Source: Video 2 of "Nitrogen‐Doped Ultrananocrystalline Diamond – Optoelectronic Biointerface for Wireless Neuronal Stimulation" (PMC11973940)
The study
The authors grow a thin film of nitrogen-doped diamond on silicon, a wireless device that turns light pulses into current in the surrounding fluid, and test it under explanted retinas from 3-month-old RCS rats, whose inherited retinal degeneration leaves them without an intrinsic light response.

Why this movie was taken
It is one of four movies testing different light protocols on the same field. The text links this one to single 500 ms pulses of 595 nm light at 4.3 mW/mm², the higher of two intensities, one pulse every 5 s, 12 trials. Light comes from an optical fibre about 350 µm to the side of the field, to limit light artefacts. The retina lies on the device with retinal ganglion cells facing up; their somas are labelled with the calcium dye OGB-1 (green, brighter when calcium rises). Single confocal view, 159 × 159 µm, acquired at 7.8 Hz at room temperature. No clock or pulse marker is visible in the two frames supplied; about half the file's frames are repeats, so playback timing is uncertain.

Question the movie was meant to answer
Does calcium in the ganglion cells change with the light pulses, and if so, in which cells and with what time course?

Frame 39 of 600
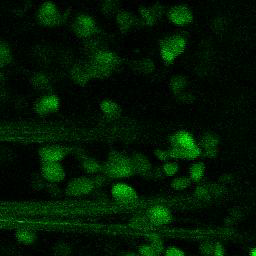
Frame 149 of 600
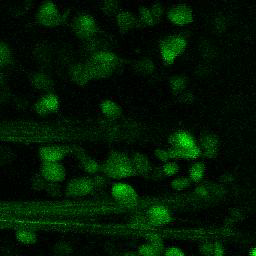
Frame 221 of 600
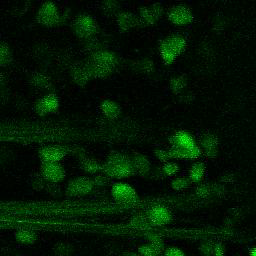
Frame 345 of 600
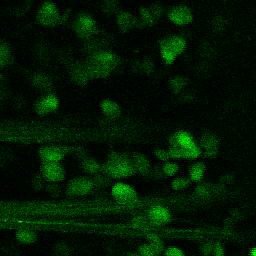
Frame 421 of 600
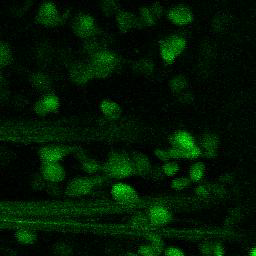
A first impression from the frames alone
A ganglion-layer cell loads calcium only when the light stops. Seen, as recorded in the notes after haze subtraction: this cell stays flat through the light and rises by roughly 15-30% after it ends, pulse after pulse, while the large soma nearby rises at onset. Stray light cannot explain a rise that begins once the haze has gone. Known: a capacitive photoelectrode can pass current of opposite sign at light-off, and retinal neurons can fire on release from inhibition. Inference: the cell is driven by the reversed current, by a surviving OFF pathway or by rebound. The background predicts driven cells but not a pure offset cell in a retina said to lack its own light response.

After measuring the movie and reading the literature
One retinal cell responds only when light stops
In one degenerated rat retina lying on a light-driven diamond stimulator, 1 of 51 measured spots stays flat during a half-second light pulse and gains calcium about 20-40 ms after the light goes off, on all 12 pulses; why it does so is untested.

One faint cell beside the round soma in the lower axon bundle stays flat through each 500 ms light pulse and then loads calcium. Among 51 regions measured the same way it is the only one that does so, although 13 show some signal after the light. The finding is therefore about one cell in one retina.

For that cell it is solid. With haze from the same scan lines removed, the change is 0.04±0.17 grey levels in light and 8.53±0.46 afterwards, 14-27%, in 12 of 12 trials. No subtraction is needed to see it: the raw trace climbs from +2.8 to +8.6 as stray light disappears. Pulse-free frames give a step SD of 1.3 and a maximum of 3.1. The large soma nearby rises within 25-75 ms of light-on, so an onset response would have been detected.

A rise after a 500 ms pulse might be a slow reaction to its start. Video 4, with 50 ms pulses at the same intensity, argues against this. The same cell is flat in two samples at 52-60 ms and raised in three at 81-100 ms, after the first pulse ends and before a response to the second is plausible. In the 500 ms movie, identical up to 50 ms, nothing happens at 55-127 ms. Both protocols give about 20-40 ms from light-off, on a line clock checked against pulse width. The early samples are few and single-trial, though all 12 Video 4 trials respond. At low intensity the cell is silent.

The cause is untested. I favour the device current, which reverses when light stops, or release from the light-on current. Against this, a current reaching many cells produced only one offset-only responder, and it was measured in a wired bench cell. An OFF response through surviving circuitry is a serious rival, since electrical OFF ganglion cells are described in RCS retina, and no blockers were used. A light or heat effect is less likely but not excluded: the inert-silicon control was run only at 1.1 mW/mm2, where this cell is silent on diamond too.

Fig. 7 marks a circle near this position as activated but pools everything within 1.5 s of onset, and the text describes calcium rising upon illumination. The images of Figs S5 and S6 could not be displayed. Offset-type responses to photovoltaic stimulation of RCS retina are in print, so this is a new case of a known kind. Varying pulse length, synaptic blockers, and inert silicon at 4.3 mW/mm2 would decide the mechanism.

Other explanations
1. Over-subtracted haze or neighbour bleed (about 2%): rejected. Raw trace rises as haze falls; the neighbour has opposite timing; the post-light map peaks on this cell.
2. Movement or focus (about 2%): no lateral shift; neighbours do not follow. Axial shift was not measured.
3. Fixed slow latency from light-on (about 3%): contradicted by Video 4 against the main movie.
4. Electrical OFF response through surviving circuitry (about 30%): for, electrical OFF ganglion cells exist in RCS retina, and a single exceptional cell fits a cell-type effect. Delay cannot decide, because the onset cell's apparent delay is similar. Test missing: blockers.
5. Residual photoreceptor OFF pathway, heat or other light effect (about 15%): against, silence at 1.1 mW/mm2, already bright for photoreceptors (inference). For, the inert-silicon control was run only at 1.1 mW/mm2, where this cell is silent on diamond too, so that control does not exclude it.

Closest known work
Nearest: PMC8284336 (passages opened): ganglion cells in RCS and healthy rat retina on photovoltaic implants classed as electrical ON and OFF. Same: opposite-polarity responders in RCS retina. Differs: subretinal pixels, spikes, white noise.
PMC5816604 (passages opened): longer response to the last pulse of a photovoltaic train in RCS retina, read as an excitatory OFF response, in cells that also respond during the train.
PMC10097427 (passages opened): organic photocapacitor; model in which attached membrane depolarises at light-on and hyperpolarises at light-off and free membrane the reverse; for pulses of 3 ms or less excitatory currents developed after light-off. Cultured cells; no offset-only cell in the passages read.
PMC10477844 (one passage opened): second capacitive spike at light-off; firing attributed to light-on.
PMC6243018 (search result only).
Left as new: one cell silent through a 500 ms pulse and loading calcium only at its end, on a diamond photocapacitor.

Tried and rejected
Over-subtraction, neighbour bleed, lateral drift, repeated frames, clipping, and fixed latency from onset. A scan-line dead-time error that would blur timing: excluded.
More offset-only cells: sought in 51 line-aligned ROIs, none found. Two others step up after light but also respond in light: 197,171 (the paper's example cell; +7.1±1.8 in light, 12.2±1.0 after, 10/12) and 24,236 (+4.1±0.6, then 8.2±0.6, 11/12). In 25 ms bins the latter already climbs at about 400 ms, before light-off, so it is not counted as an offset cell; in Video 4 it is weak.
A dip during light: -1.2±0.5 with one background, 0.04±0.17 with another, so not claimed.
The first Video 4 row-matched trace failed (NaN) and was redone. Error bars in the 25 ms bins of a check are too small because rows within a frame are not independent.

